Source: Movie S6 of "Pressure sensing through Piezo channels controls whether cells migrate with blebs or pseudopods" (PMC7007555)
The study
The authors use a "cell squasher", a plunger pressing on an agarose overlay, to apply defined uniaxial loads to Dictyostelium amoebae moving between the agarose and glass, usually chemotaxing to cyclic AMP. They ask how mechanical load affects the way cells move, by blebs (rounded, abruptly expanding projections, initially free of F-actin) or by pseudopods (slower, F-actin at the leading edge).

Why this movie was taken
It belongs to the basic description of the response to load. A single panel shows cells, probably parental strain Ax2 under 0.5% agarose, in red on black. Red is most likely an F-actin reporter; the exact reporter and strain are not stated for this movie. On-screen labels give the stage and frame rate: "400 Pa load, 2 fps" at the start, and "Load removed, 1 frame per 2 min" at the end, so the time step differs between stages. White asterisks are added by the authors; in the paper's figures they mark blebs. Scale bar 10 µm.

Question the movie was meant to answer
What shapes and projections do cells have while a load is applied, and what, if anything, is different after it is taken off?

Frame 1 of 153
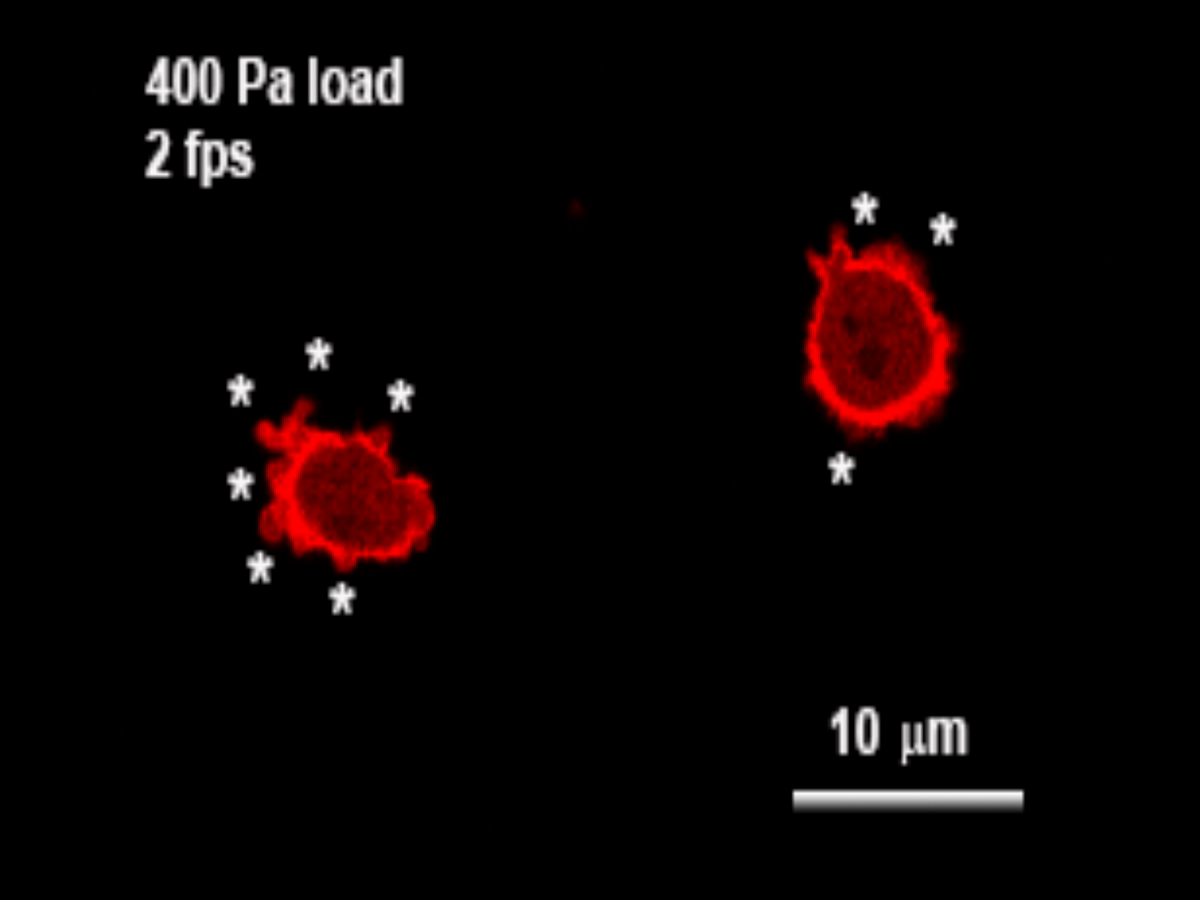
These Dictyostelium amoebae are squeezed between agarose and glass under 400 Pa, and both look rounded and compact, about 6-9 µm across, with no single dominant front. Each cell has a contractile cortex, a thin actin and myosin II shell tethered to the plasma membrane. The reporter, probably for F-actin, outlines it as a bright, continuous rim around dimmer cytoplasm, while the dark spots inside the upper cell are probably vacuoles or the nucleus excluding the probe.

A migrating cell can advance by polymerising actin against the membrane to make a pseudopod, or by letting internal pressure tear membrane from cortex, so that fluid inflates a bleb before a new cortex assembles beneath it. Work on these cells shows that mechanical resistance favours blebs; the movie asks what load does to cell shape and projections, and whether removing it reverses this.

Small projections are scattered around much of the lower cell, where six asterisks probably mark blebs, and a broader lobe bulges from one side. The upper cell has three asterisks, a scalloped fringe outside its bright rim and a thin forked projection. Most projections already carry reporter, so if they are blebs they have probably begun rebuilding cortex; one still frame cannot show how fast they formed.

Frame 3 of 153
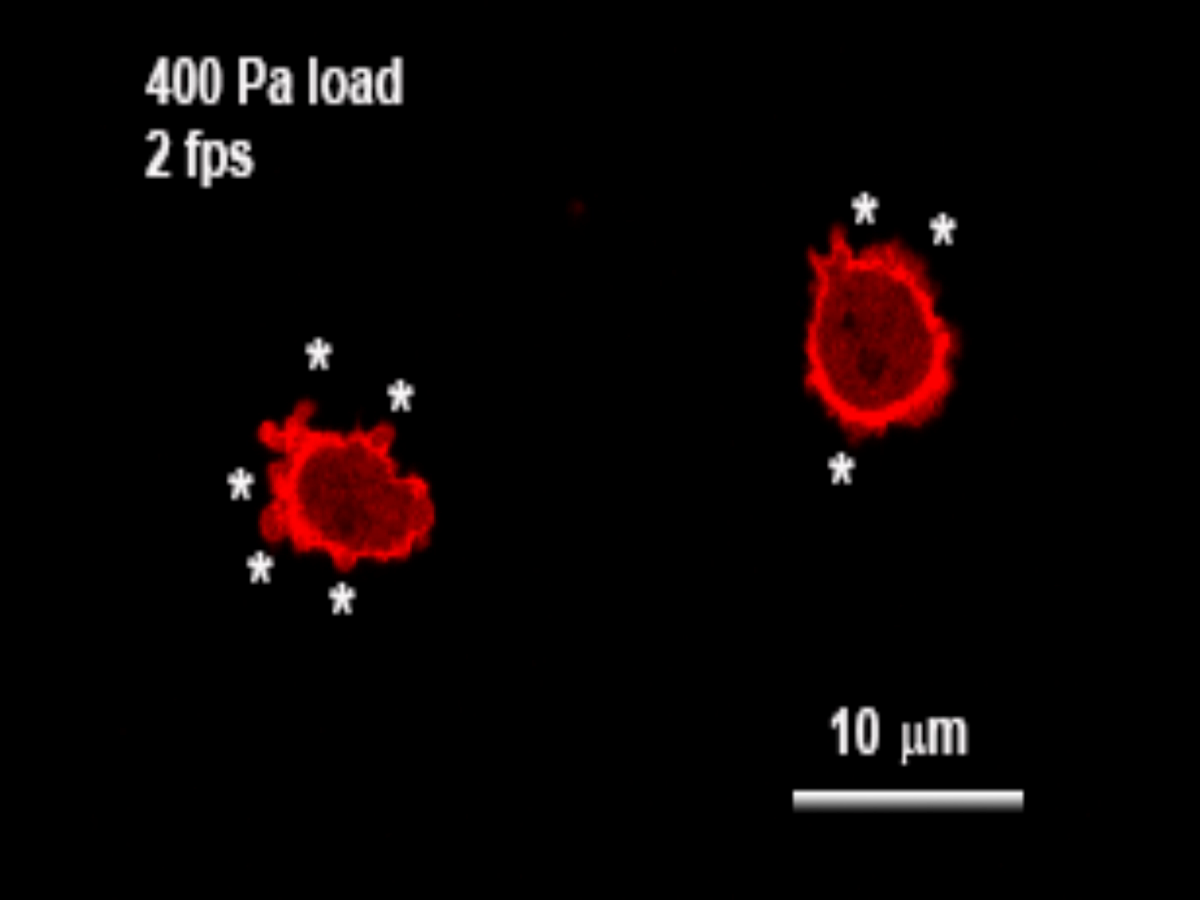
Over about a second, taking the label as the acquisition rate, both loaded cells mostly hold their shape. Neither cell body moves, and the upper cell's rim, fringe and forked projection are essentially unchanged. Blebs in Dictyostelium typically expand within a second or so, so most of these projections are probably already past inflation, held by the reporter-rich cortex around them. One asterisk beside the lower cell has gone although the knob there remains, which fits marks that flag a bleb's appearance rather than its lifetime.

The lower cell's broad lobe is also steady. Dim cytoplasm runs from the body into it without a reporter-rich line across its base, in the first frame as in this one, while its outer edge stays bright. If the lobe began as a bleb, the old cortex at its base had been dismantled before the movie starts, and a new one already supports the membrane.

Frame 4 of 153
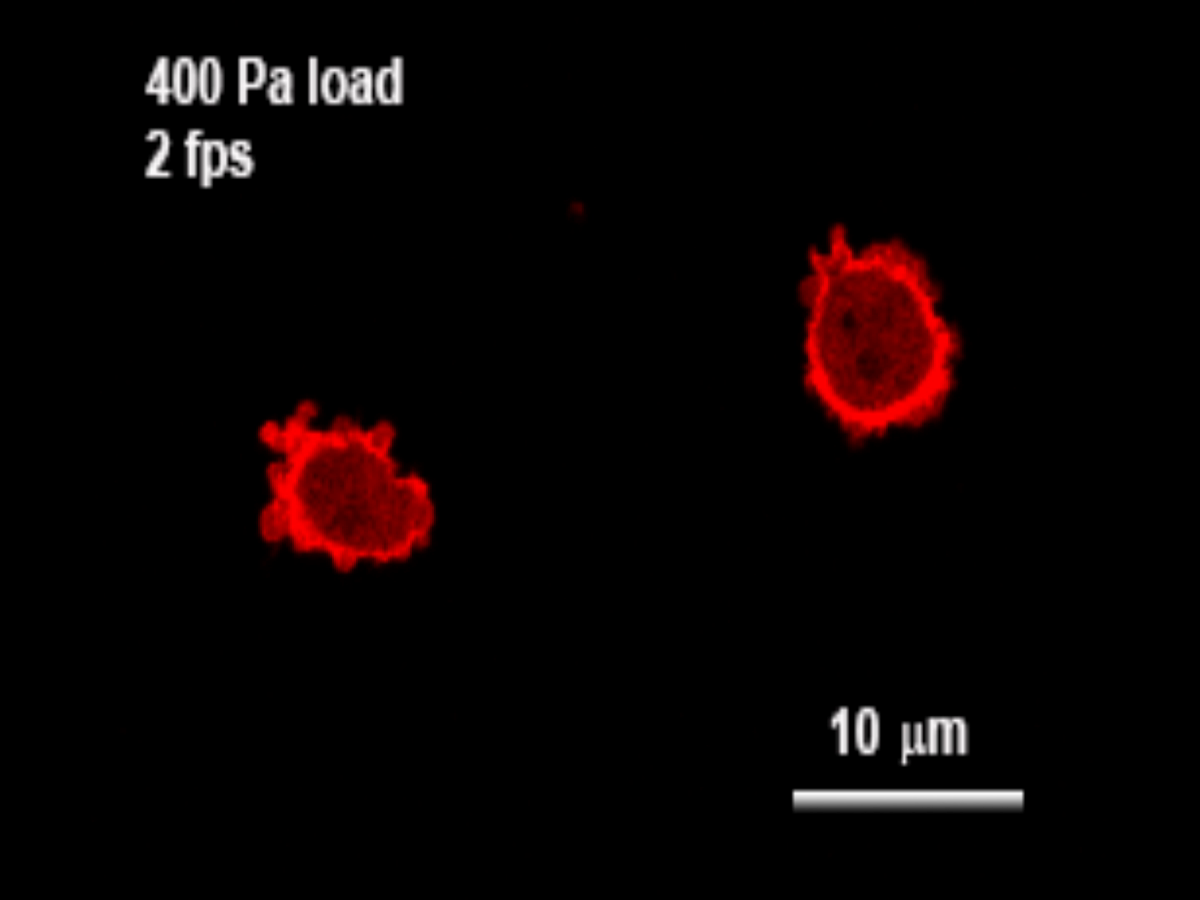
Both loaded cells appear to push out a new bleb within a single frame interval, about half a second if the label gives the acquisition rate. In the lower cell, a rounded bump about 1 µm wide and 0.6 µm tall rises between two older knobs, and in the upper cell one of similar height spreads over about 1.5 µm of the flank just below the forked projection. Both are dimmer than the rim, which still runs beneath them. That is the pattern expected when membrane tears off the cortex and cytosol carrying unbound probe fills the gap, leaving the old cortex behind at the base. Neither bump carries an asterisk in this frame, so calling them blebs is my reading; a small projection moving into the focal plane could look similar.

The older knobs keep their shape although all asterisks have now gone, so they outlast their marks. Neither cell body moves: the new projections have not produced any net advance.

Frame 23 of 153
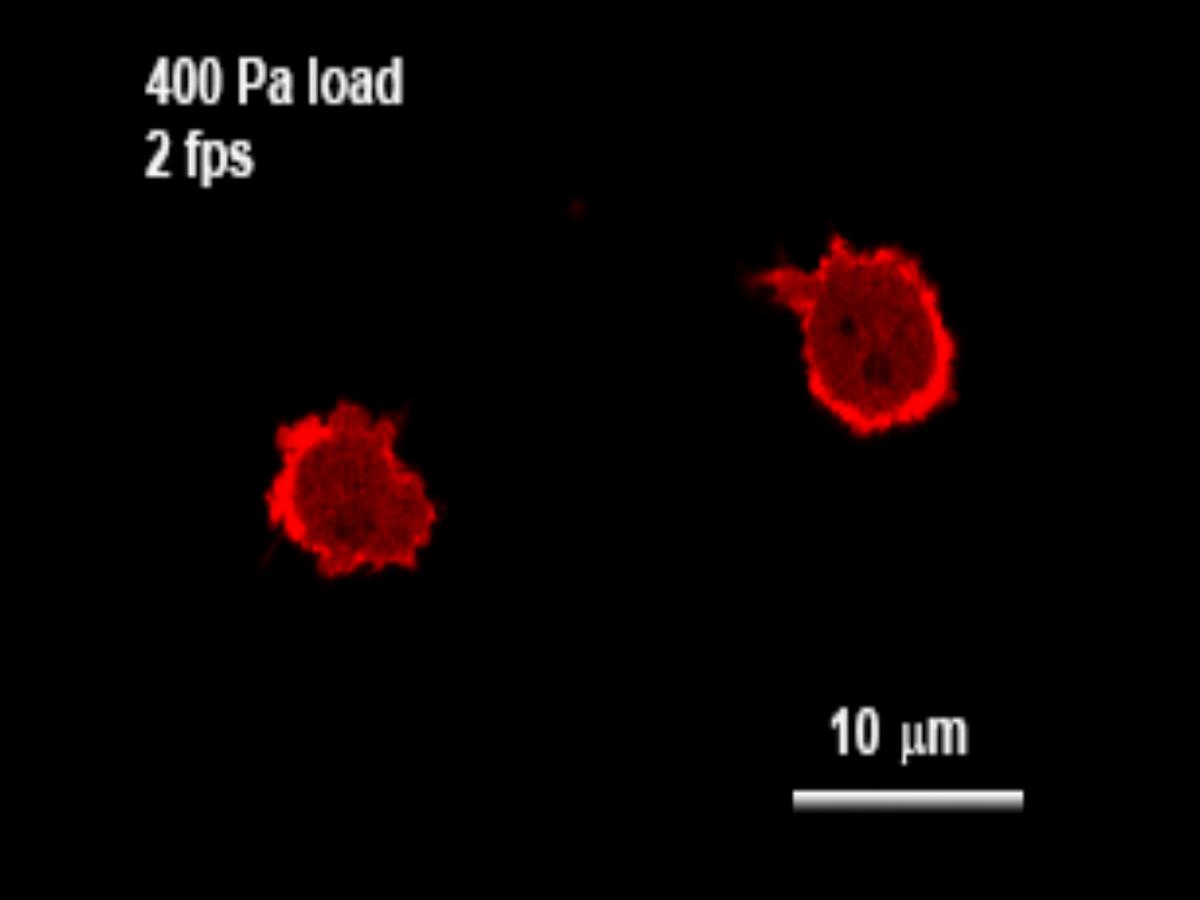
The lower cell completes one bleb and starts another while the load is on. The bump between its knobs swells to about 1.1 µm tall and nearly 2 µm wide within another half second, stays dim above a reporter-rich line at its base, and now briefly carries an asterisk. Some 2 s later a second dim bump, about 1 µm across, inflates on the opposite flank in roughly a second, also outside an intact rim. The first bump's basal line then fades over about 10 s. Such a line is the actin scar, the old cortex left behind and later degraded (PMC5532237).

The upper cell's bump also starts dim over its old rim, but after about 2 s a reporter-rich tip emerges and advances roughly 2 µm in 10 s, ending in fine threads. A bleb has probably been taken over by actin polymerisation, as a small pseudopod with filopodia.

Elsewhere older projections are drawn in: the upper cell's fringe shrinks, and the lower cell's knobs merge into a thick cortex, probably contracted by myosin. Neither cell body advances.

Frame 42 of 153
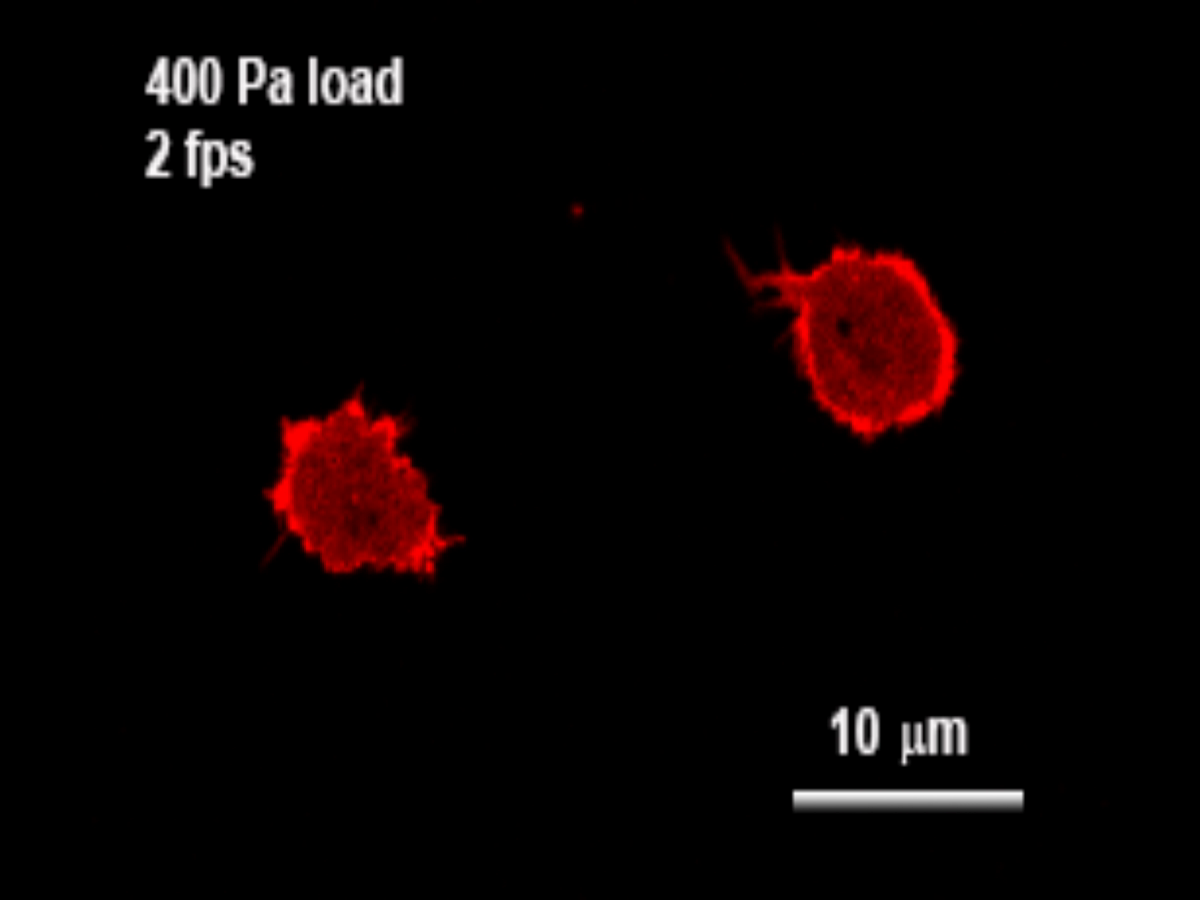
Both loaded cells now replace rounded projections with pointed, reporter-rich ones, probably by bundling and polymerising actin, and I see no new bleb over these roughly 10 s. In the lower cell, reporter first concentrates at the outer corner of the broad lobe, and only then does a thin spike grow from it, reaching about 1 µm over a few seconds. The dim bump between the knobs also sharpens to a bright tip. If the lobe and bump began as blebs, this fits cytoplasm-filled membrane being taken over by a new actin cortex, which then supports filopodia.

The upper cell's projection slims at its base and splays into threads up to about 2 µm long. It is behaving less like an advancing pseudopod than I suggested, and more like a cluster of filopodia. A stationary background speck sharpens at the end, so a small focus drift may exaggerate the finest threads and explain the fading dark spots. Neither cell body advances.

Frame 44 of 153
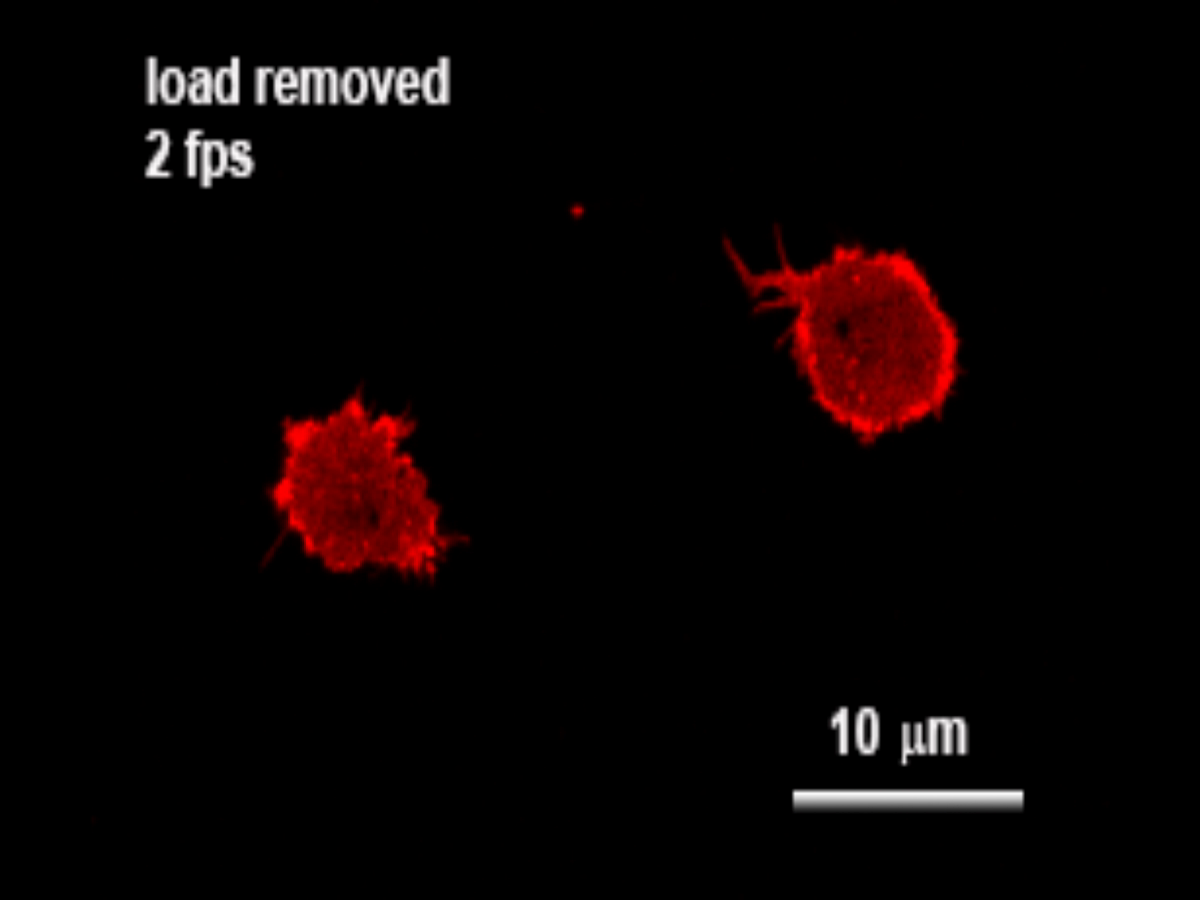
The cells do not spring into a new shape when the plunger's load comes off: both keep the same outline, area and filopodia-like threads in the first frame labelled "load removed". Their form is therefore probably held by the actin cortex, and by the agarose that presumably still covers them, rather than being an elastic flattening that recovers at once. Any recovery that requires rebuilding actin should take longer.

What does change is the reporter pattern. The upper cell's rim becomes thinner and more broken on its far flank from the threads, while small bright spots appear beneath the cell body, mostly near the thread-bearing side. The lower cell also looks grainier. In Dictyostelium such spots are often actin foci on the membrane facing the glass, at adhesion or endocytic sites. Because the threads and a stationary background speck sharpen simultaneously, unloading has probably shifted the focal plane toward the glass, so I would not yet call this cortical loss or new actin assembly.

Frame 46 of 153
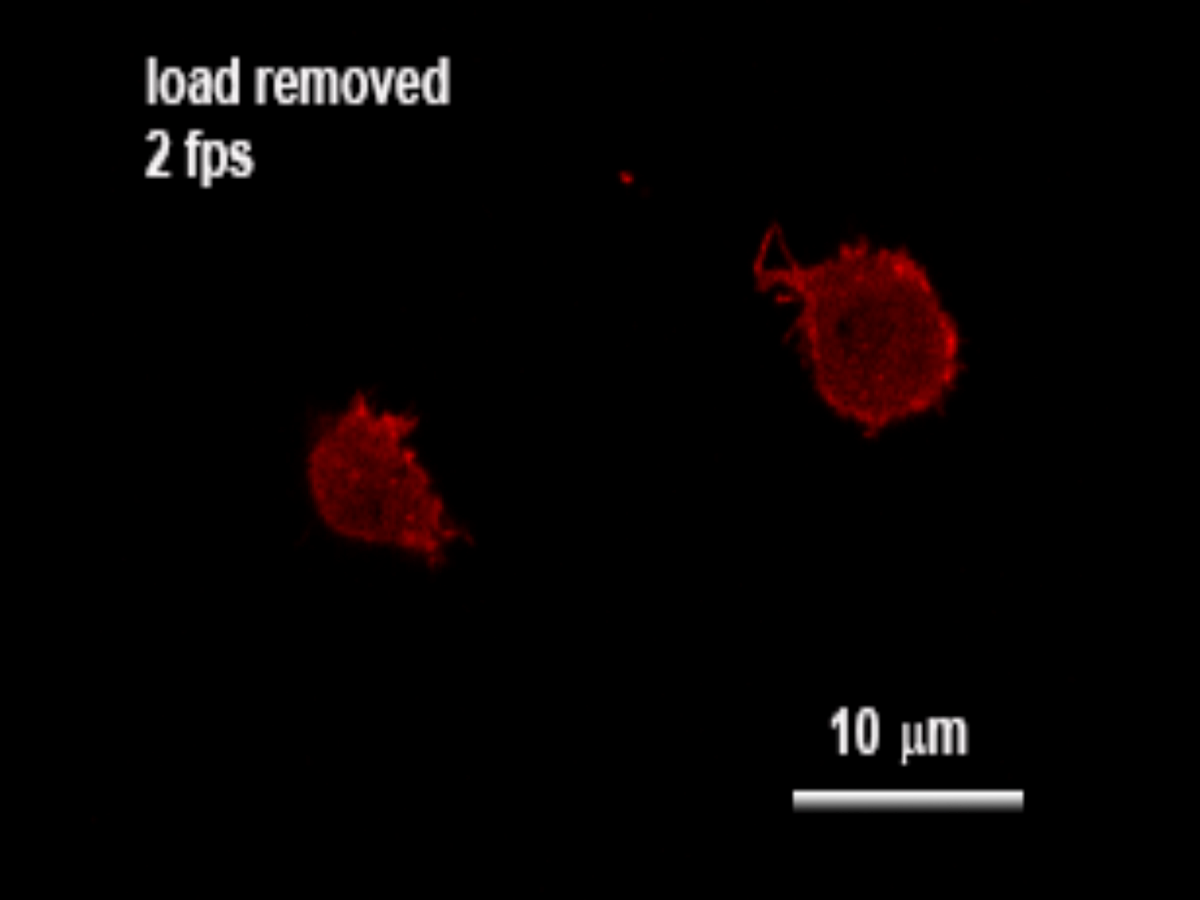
The cells begin to change shape within about a second of unloading, probably because the overlay lifts and stops pinning them flat. In the lower cell, the reporter-rich knobs opposite the old broad lobe fade first. The in-focus margin there then withdraws by about 1.4 µm to a smooth arc, while the lobe side stays in place. Faint haze remains where the knobs and thread were, so this flank has probably peeled out of the focal plane as the cell thickens, rather than being pulled in by myosin, though some contraction is possible. General dimming of both cells has the same focus problem and cannot be read as actin disassembly.

The upper cell's body barely changes, but its longest filopodium folds sharply toward the cell just as the background speck shifts over 2 µm in a similar direction. Moving agarose or fluid has probably dragged this flexible actin bundle passively. My earlier suggestion that the flattened form does not recover at once now holds only for the first unloaded frames.

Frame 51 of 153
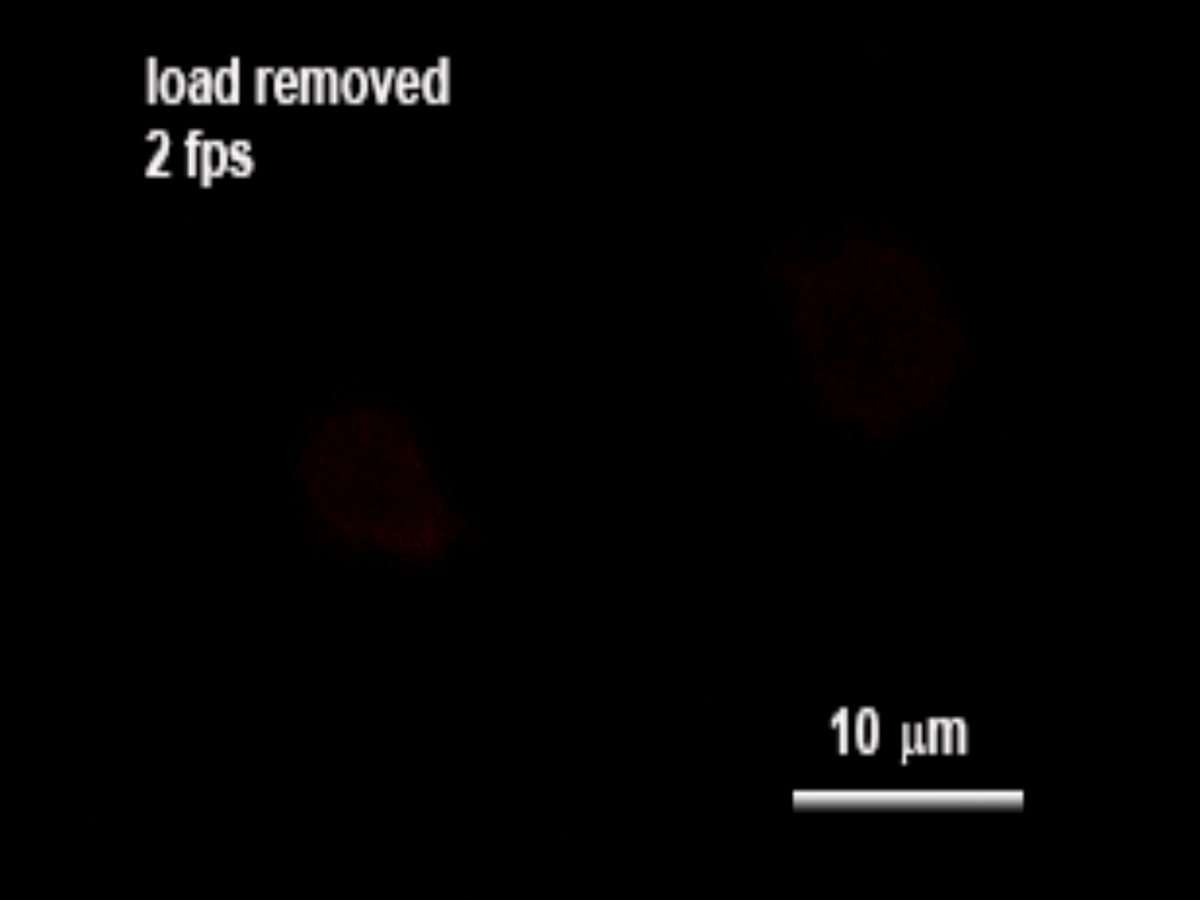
Both cells stay anchored to the glass as the unloaded overlay probably shifts over them. Over about 1.5 s a background speck slides roughly 7 µm, slowing slightly, yet neither cell body follows. Adhesion to the substrate therefore probably resists the movement of agarose or fluid. The upper cell's folded filopodium also keeps its shape while its outline can still be followed, so the pull I inferred was probably a brief tug, not a continuous drag.

The near-total loss of reporter signal is not actin disassembly. Breaking down F-actin would release probe into the cytoplasm and leave the cell interior bright, but here rim, interior and threads fade together in both cells within about 2 s, and the lower cell brightens slightly at the end. The focal plane has most likely slipped away from the cells as the assembly relaxed. The faint outlines show no gross change in shape, but new blebs or pseudopods could not be seen at this point.

